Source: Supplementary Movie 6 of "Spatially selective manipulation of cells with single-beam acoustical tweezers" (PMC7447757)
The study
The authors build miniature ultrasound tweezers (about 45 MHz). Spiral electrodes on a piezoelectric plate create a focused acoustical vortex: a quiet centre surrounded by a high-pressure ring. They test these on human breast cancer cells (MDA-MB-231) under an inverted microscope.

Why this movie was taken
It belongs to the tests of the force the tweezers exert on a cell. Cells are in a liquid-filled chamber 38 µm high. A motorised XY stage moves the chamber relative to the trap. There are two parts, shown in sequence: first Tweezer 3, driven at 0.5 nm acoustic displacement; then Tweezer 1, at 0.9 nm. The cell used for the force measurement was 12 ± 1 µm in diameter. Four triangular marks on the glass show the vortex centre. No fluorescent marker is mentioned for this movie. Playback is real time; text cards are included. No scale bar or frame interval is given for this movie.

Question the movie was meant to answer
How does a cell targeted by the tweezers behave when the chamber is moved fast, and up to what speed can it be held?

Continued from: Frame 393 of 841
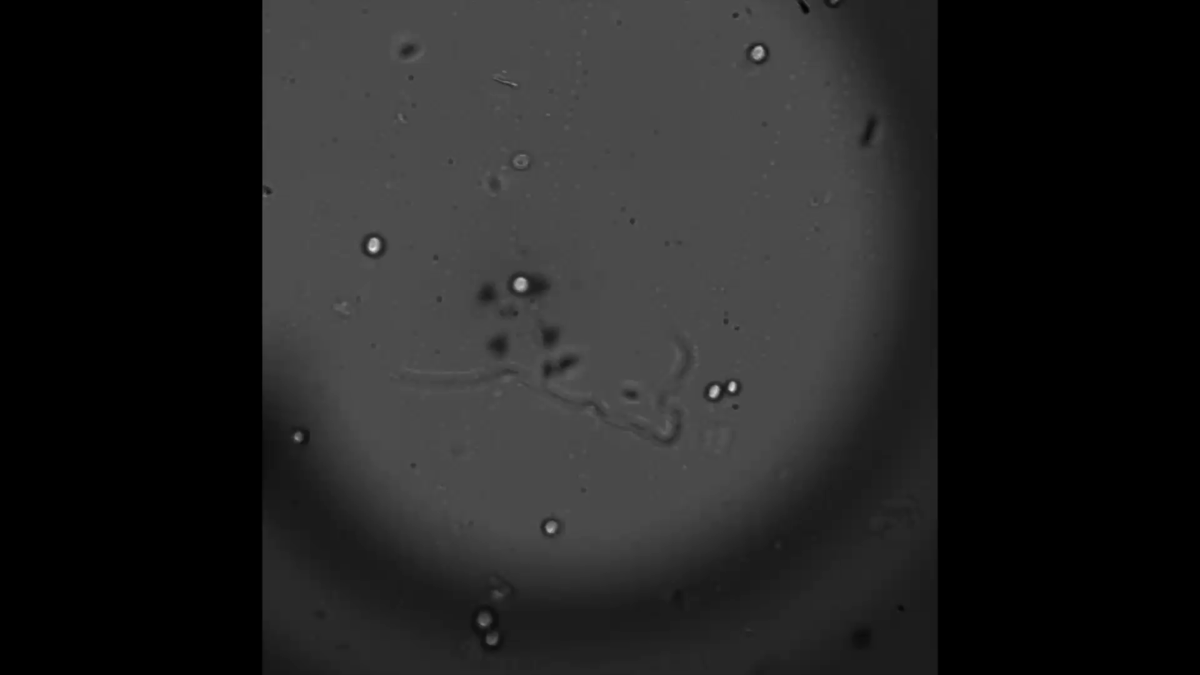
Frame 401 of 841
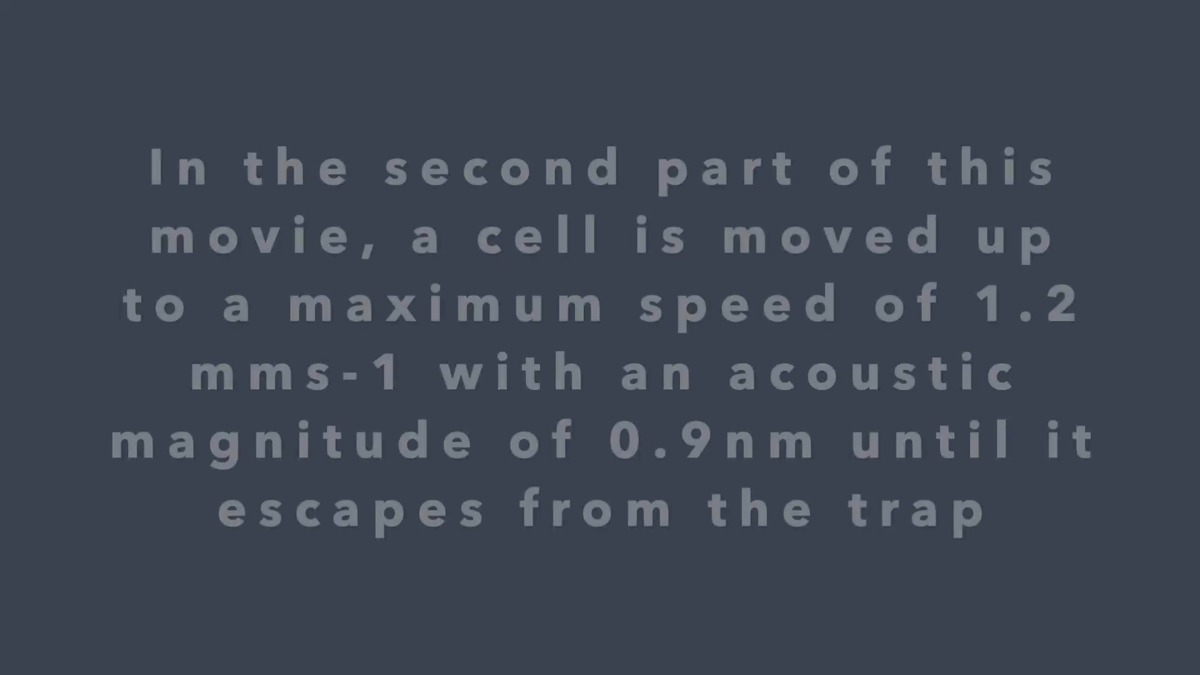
The target cell ends the first part still at its standing position beside one mark, round and not lost. In the last moments it holds no measurable load: its neighbours, the filament and the debris are all still too, so the chamber has apparently stopped. The first test therefore shows retention but no escape, which makes it a lower limit on the trapping force.

The new card announces up to 1.2 mm/s at 0.9 nm, until escape. Drag rises in proportion to speed, so the earlier estimate triples to about 135 pN for a 12 µm cell, and perhaps nearer 190 pN with the floor and ceiling close by. Radiation force usually scales with the square of amplitude, so it would rise about 3.2-fold, close to the added load, although a different tweezer makes this only a rough comparison. Viscous stress would still be a few tenths of a pascal, so the cell should probably slip over the pressure ring intact rather than deform. That remains to be seen.

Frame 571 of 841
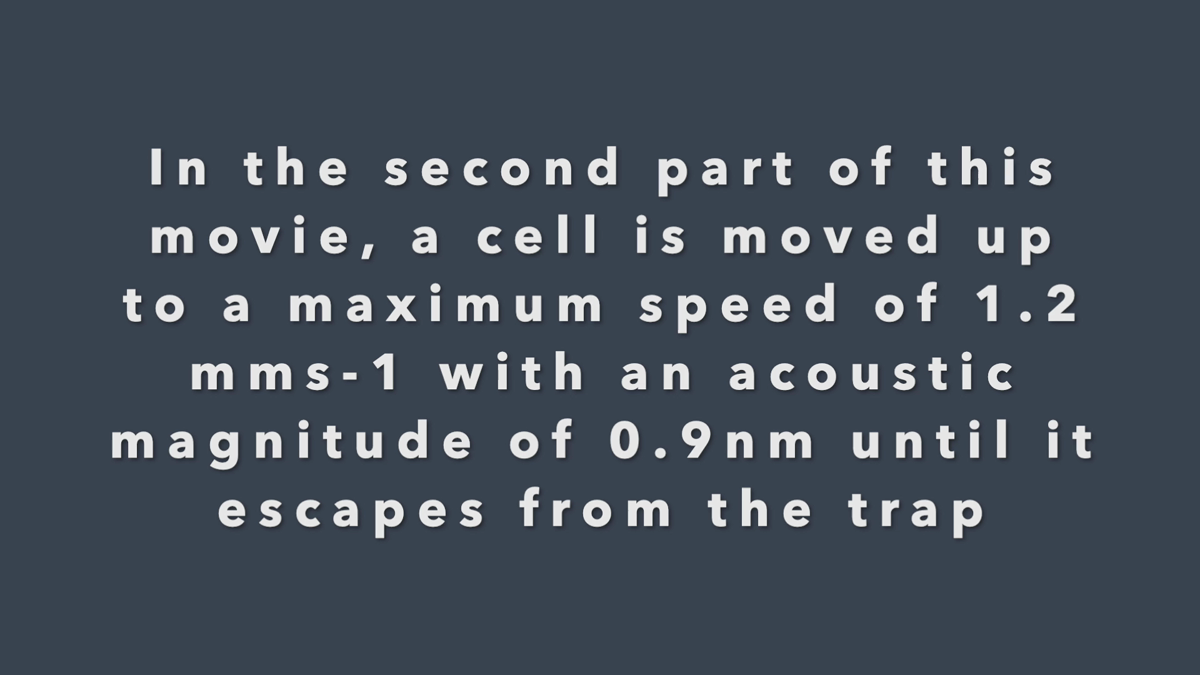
No cell is in view over this interval: the card announcing up to 1.2 mm/s at 0.9 nm brightens, holds and begins to dim, so the movie shows nothing new about the cell's shape, its freedom from the glass or the vortex's hold on it. The escape it announces is the authors' statement, not yet something seen here.

When the chamber returns, the manner of loss will be informative. If drag simply exceeds the greatest trapping force, the cell should leave downstream during fast motion, cross the pressure ring abruptly and then travel with its neighbours, still round. Loss while the chamber is slow or still would point elsewhere, for example to weakened sound, a collision with another cell or snagging on the glass. Because drag also depends on cell size and height in the chamber, one escape would give only an approximate force.

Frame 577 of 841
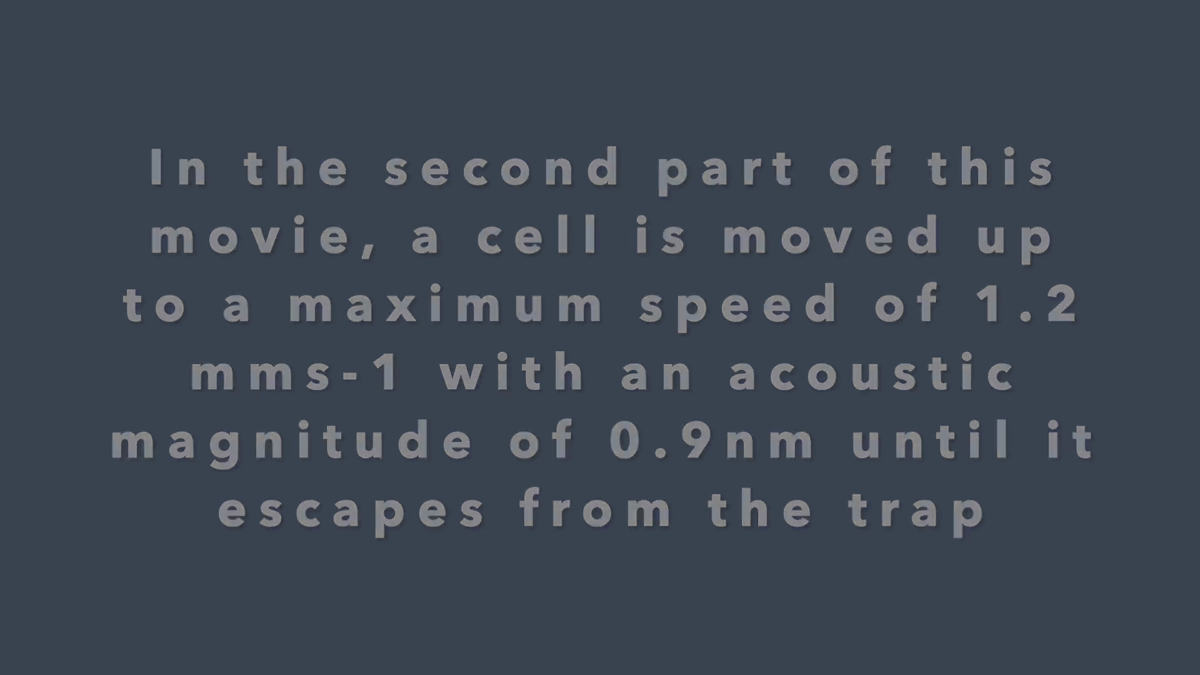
The second target cell has not yet come into view: only the card announcing up to 1.2 mm/s at 0.9 nm fades over these few frames, with no chamber, marks or neighbouring cells behind it. The interval therefore says nothing about this cell's shape, its freedom from the glass or how firmly the stronger vortex holds it, and the expectation of an abrupt, intact escape downstream during fast motion remains untested.

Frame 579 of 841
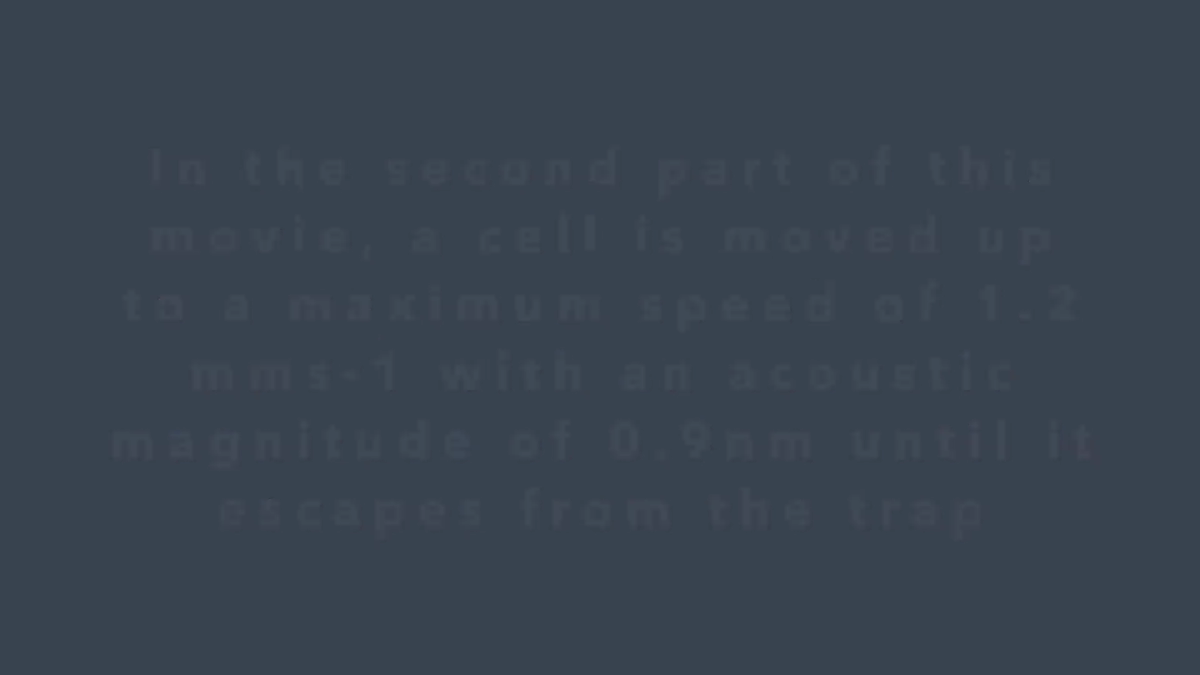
The second target cell is still out of view: the card announcing up to 1.2 mm/s at 0.9 nm has faded almost completely, with no chamber, marks or neighbouring cells behind it yet. The interval therefore shows nothing about this cell's shape, its freedom from the glass or the stronger vortex's hold on it, and the expectation that it will slip out intact and downstream once drag exceeds the trapping force remains untested.

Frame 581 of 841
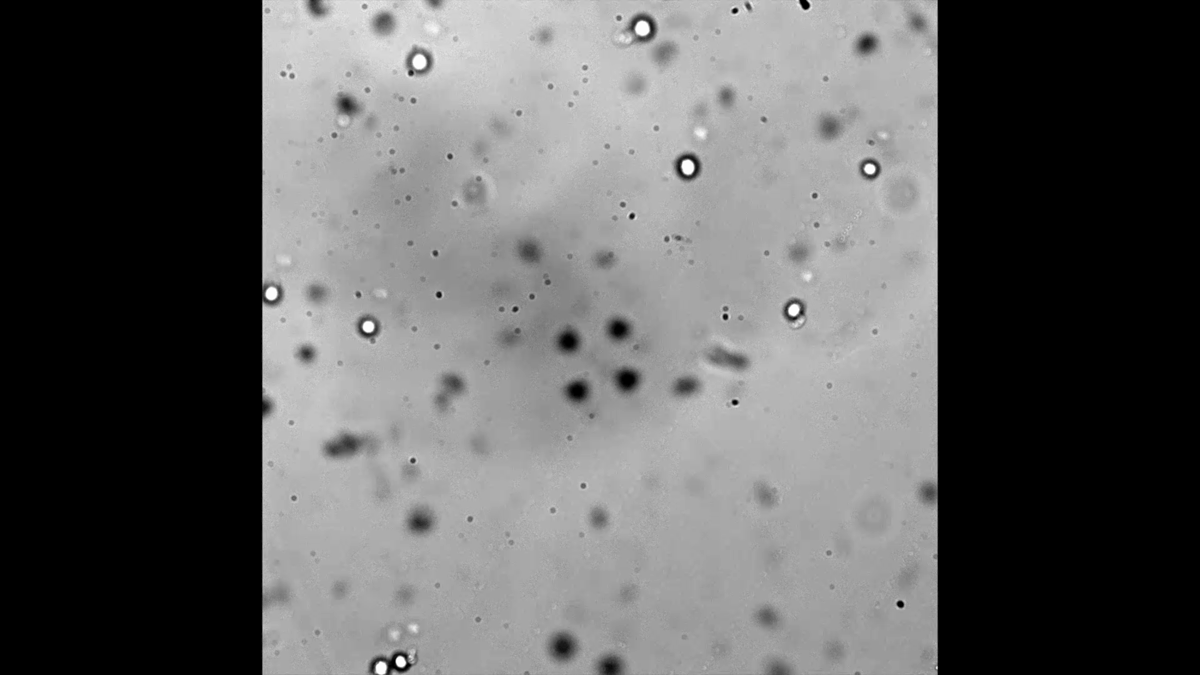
The second group of MDA-MB-231 cells is now in view, and the trap core is empty: no cell lies among the four central marks, and the nearest are roughly ten cell diameters away. Unlike in the first part, a target must therefore still be brought to the vortex. This single view shows neither motion nor whether the sound is on.

About nine cells are visible, all compact and smooth-edged with bright, lens-like centres and no spread lamellae. This fits rounding under cortical tension but does not exclude weak attachment to the glass. Two touch near the chamber view's edge, and at least two cells carry a small pale bump, probably a bleb or debris.

The cells differ somewhat in apparent size, which matters for escape. Drag grows with diameter, while radiation force on a small particle grows roughly with volume, so a smaller cell should slip out at lower speed. At 45 MHz a 12 µm cell is about a third of a wavelength, so that scaling is only approximate.

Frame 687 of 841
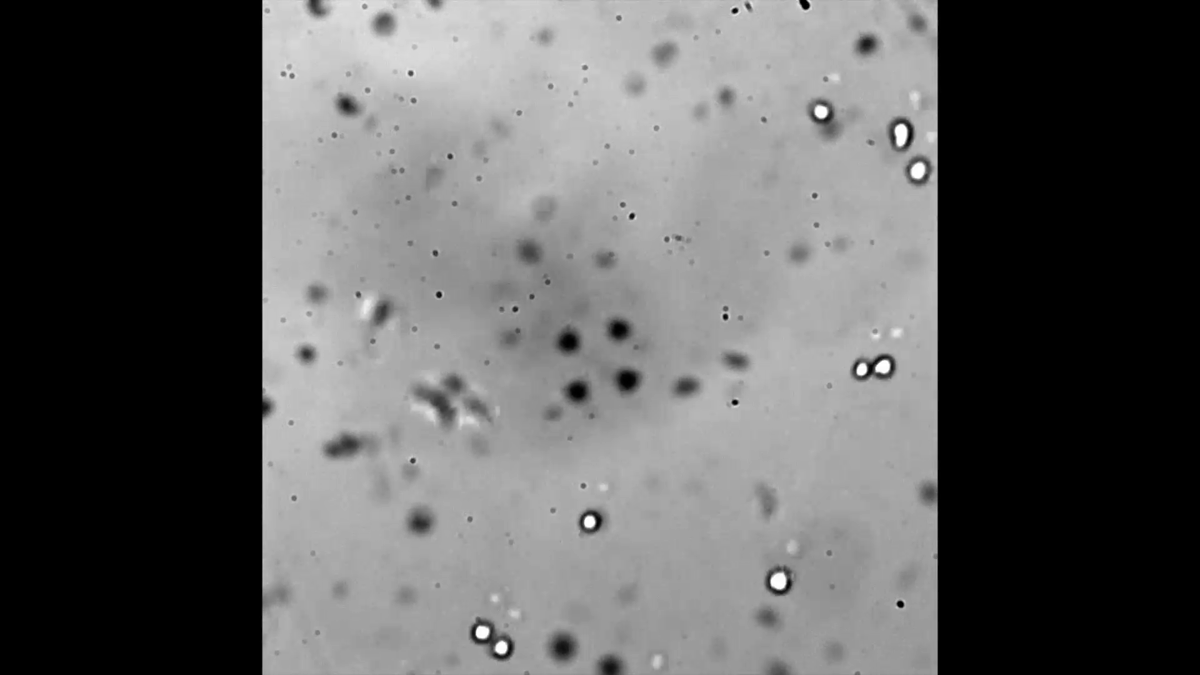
The second target is captured, held through fast flow, then lost. Chamber motion first carries a cell beside one mark. With the chamber almost still, it jumps about three quarters of a diameter to the trap position as a neighbour shifts too, so the sound has probably come on.

As flow rises, the target stays round but sits about half to nearly one diameter downstream, like a spring loaded by drag. Two neighbours do not simply stream past: they slide round the target about six diameters out, pause downstream and are swept off. This is good evidence for a weaker outer ring, which can also trap particles in related tweezers (PMC6461452). Other cells pass within about two diameters without dislodging the target.

In mid-run every neighbour is replaced at once and the held cell looks smaller. The recording is probably cut there, so the cell that escapes may be another one.

The flow pauses and the held cell springs back upstream. During the next, fastest burst it is found about two and a half diameters downstream, then is carried off with the liquid, still round. A neighbour swept through the core in the same burst and travels beside it, almost touching. Drag probably exceeded the trapping force, but that neighbour may have helped push the cell out.

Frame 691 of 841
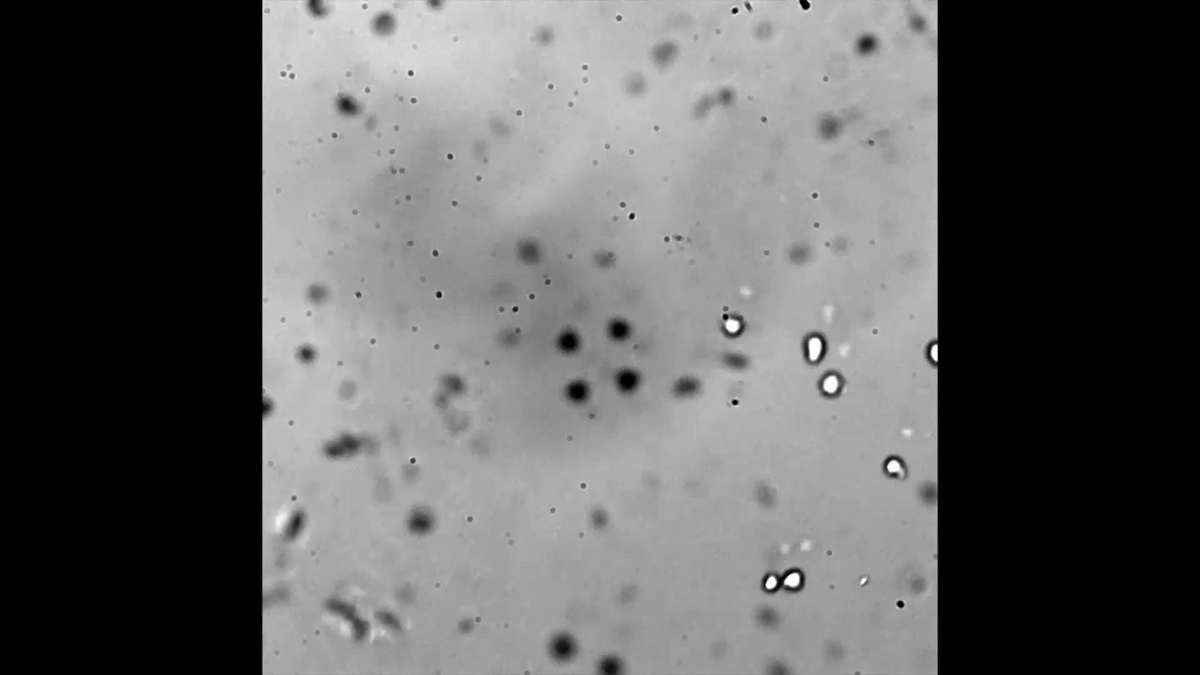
The escaped cell is not recaptured: the core stays empty while free cells ride past with the chamber, so liquid motion now sets their positions. The single cells, the touching pair and the nearby debris all shift about twelve cell diameters in the same direction and by nearly the same amount, keeping their spacing. One cell ends roughly seven diameters from the core without having lagged, and the pair beside it does not turn, unlike the pair in the first part. Any outer field here is therefore negligible against this drag, or the sound is off, which these frames cannot tell.

The cells stay smooth-edged and unstretched, as expected for viscous stress well below cortical tension. The escaped cell and the neighbour that left the core with it start this interval downstream of the core, nearly touching and round, and are carried out of view by the flow. The cell therefore left the trap without visible deformation, although its outline says nothing about membrane damage or viability.

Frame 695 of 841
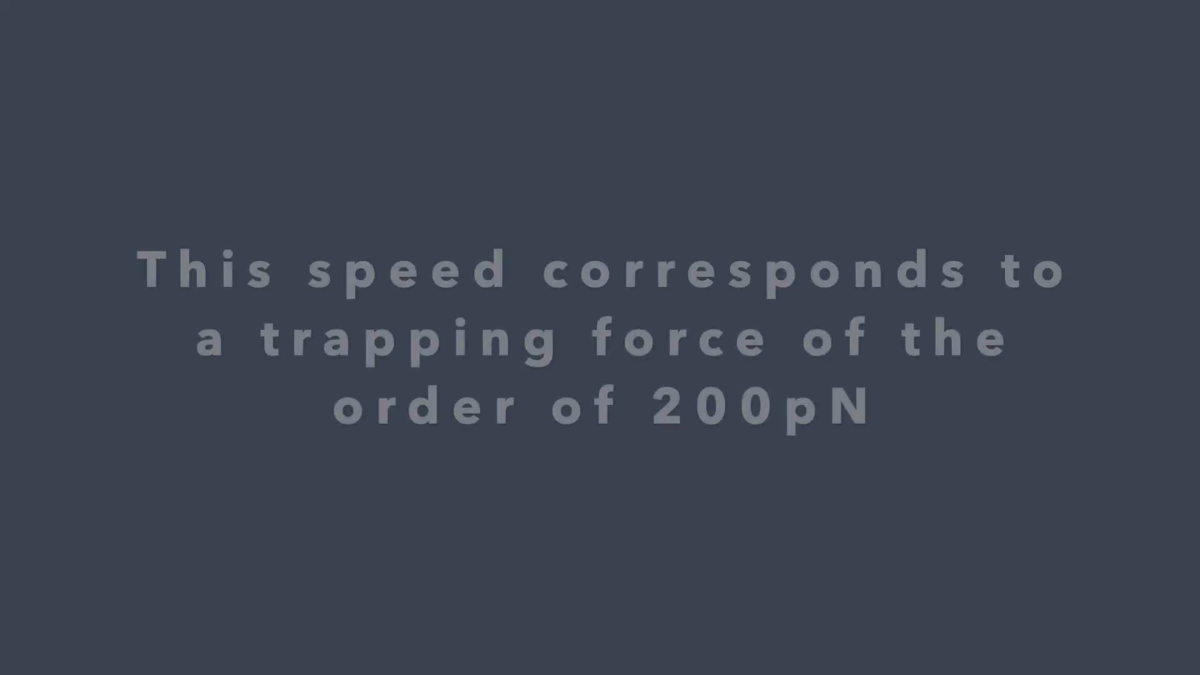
No cell is visible at the end of this interval: the view of free neighbours gives way to a card stating that the escape speed corresponds to a trapping force of the order of 200 pN. That figure is the authors' inference, but it agrees with the earlier estimate of about 190 pN for a 12 µm cell at 1.2 mm/s once drag from the floor and ceiling is included. It also shows how much the walls matter, since unbounded Stokes drag would give only about 135 pN. A cell nearer the glass would feel more drag, so "of the order of" is fitting.

For the cell, 200 pN is probably a few hundred times its buoyant weight. In other work, single integrin bonds break at tens of piconewtons, while well-spread cells resist nanonewtons. This force should therefore move suspended or barely attached cells, but probably not tear spread ones from the glass.

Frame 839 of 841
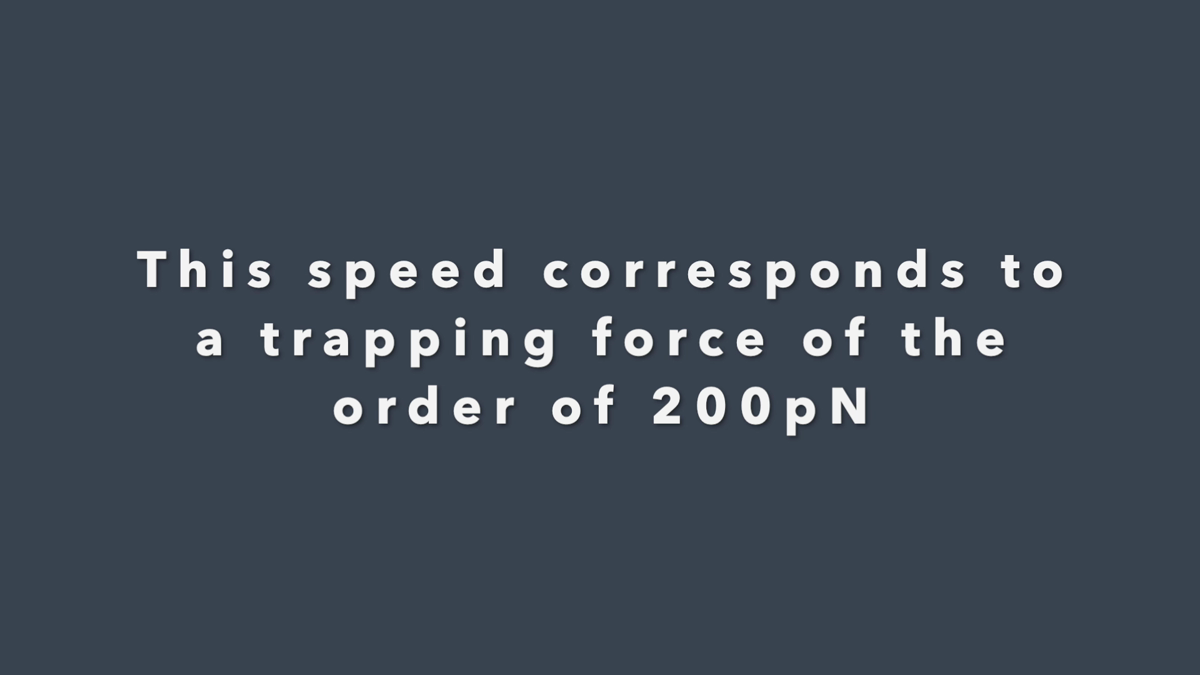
No cell returns to view before the movie ends: the card giving a trapping force of the order of 200 pN brightens and holds, so the lost target's condition beyond the first moments after release stays unknown.

Taken together, the two tests show rounded, unspread cancer cells behaving as passive bodies, placed by the balance of acoustic force and drag. The first cell kept its place and outline while its neighbours streamed past. In the second part the held cell shifted downstream under load, and the cell in the trap after the probable cut was lost in the fastest burst, with another cell passing through the core. One such escape gives an approximate limit for that cell and that tweezer, not a general value for MDA-MB-231 cells.

A round outline shows only that these cells did not visibly deform. Whether their membranes, viability or later adhesion were affected by the sound cannot be judged here, and would need a viability dye or follow-up of spreading and division over hours.

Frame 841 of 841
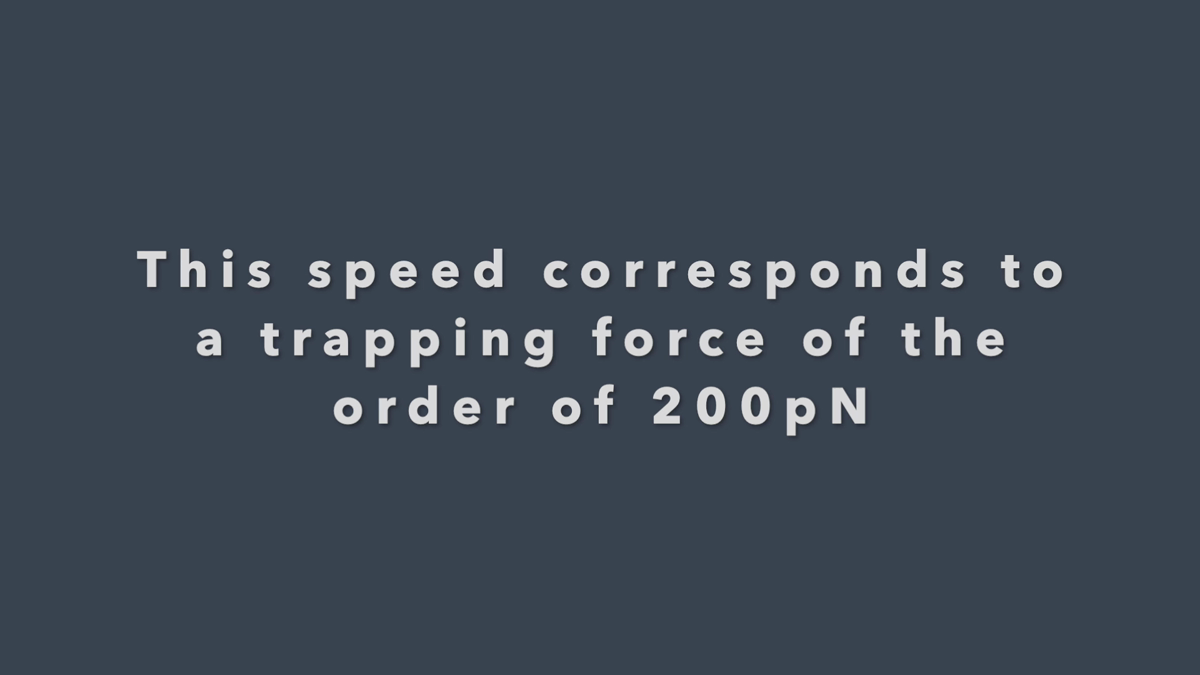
The cells do not return before the movie ends: only the card giving a trapping force of the order of 200 pN begins to fade, so this interval adds nothing about the lost target or its neighbours. The conclusions therefore rest on what was seen earlier, namely one rounded cell retained in the vortex at a stated 0.4 mm/s and a cell lost, still round, during fast flow at a stated maximum of 1.2 mm/s. Whether drag alone pushed that cell out, and whether either cell stayed viable and able to spread afterwards, remains open.

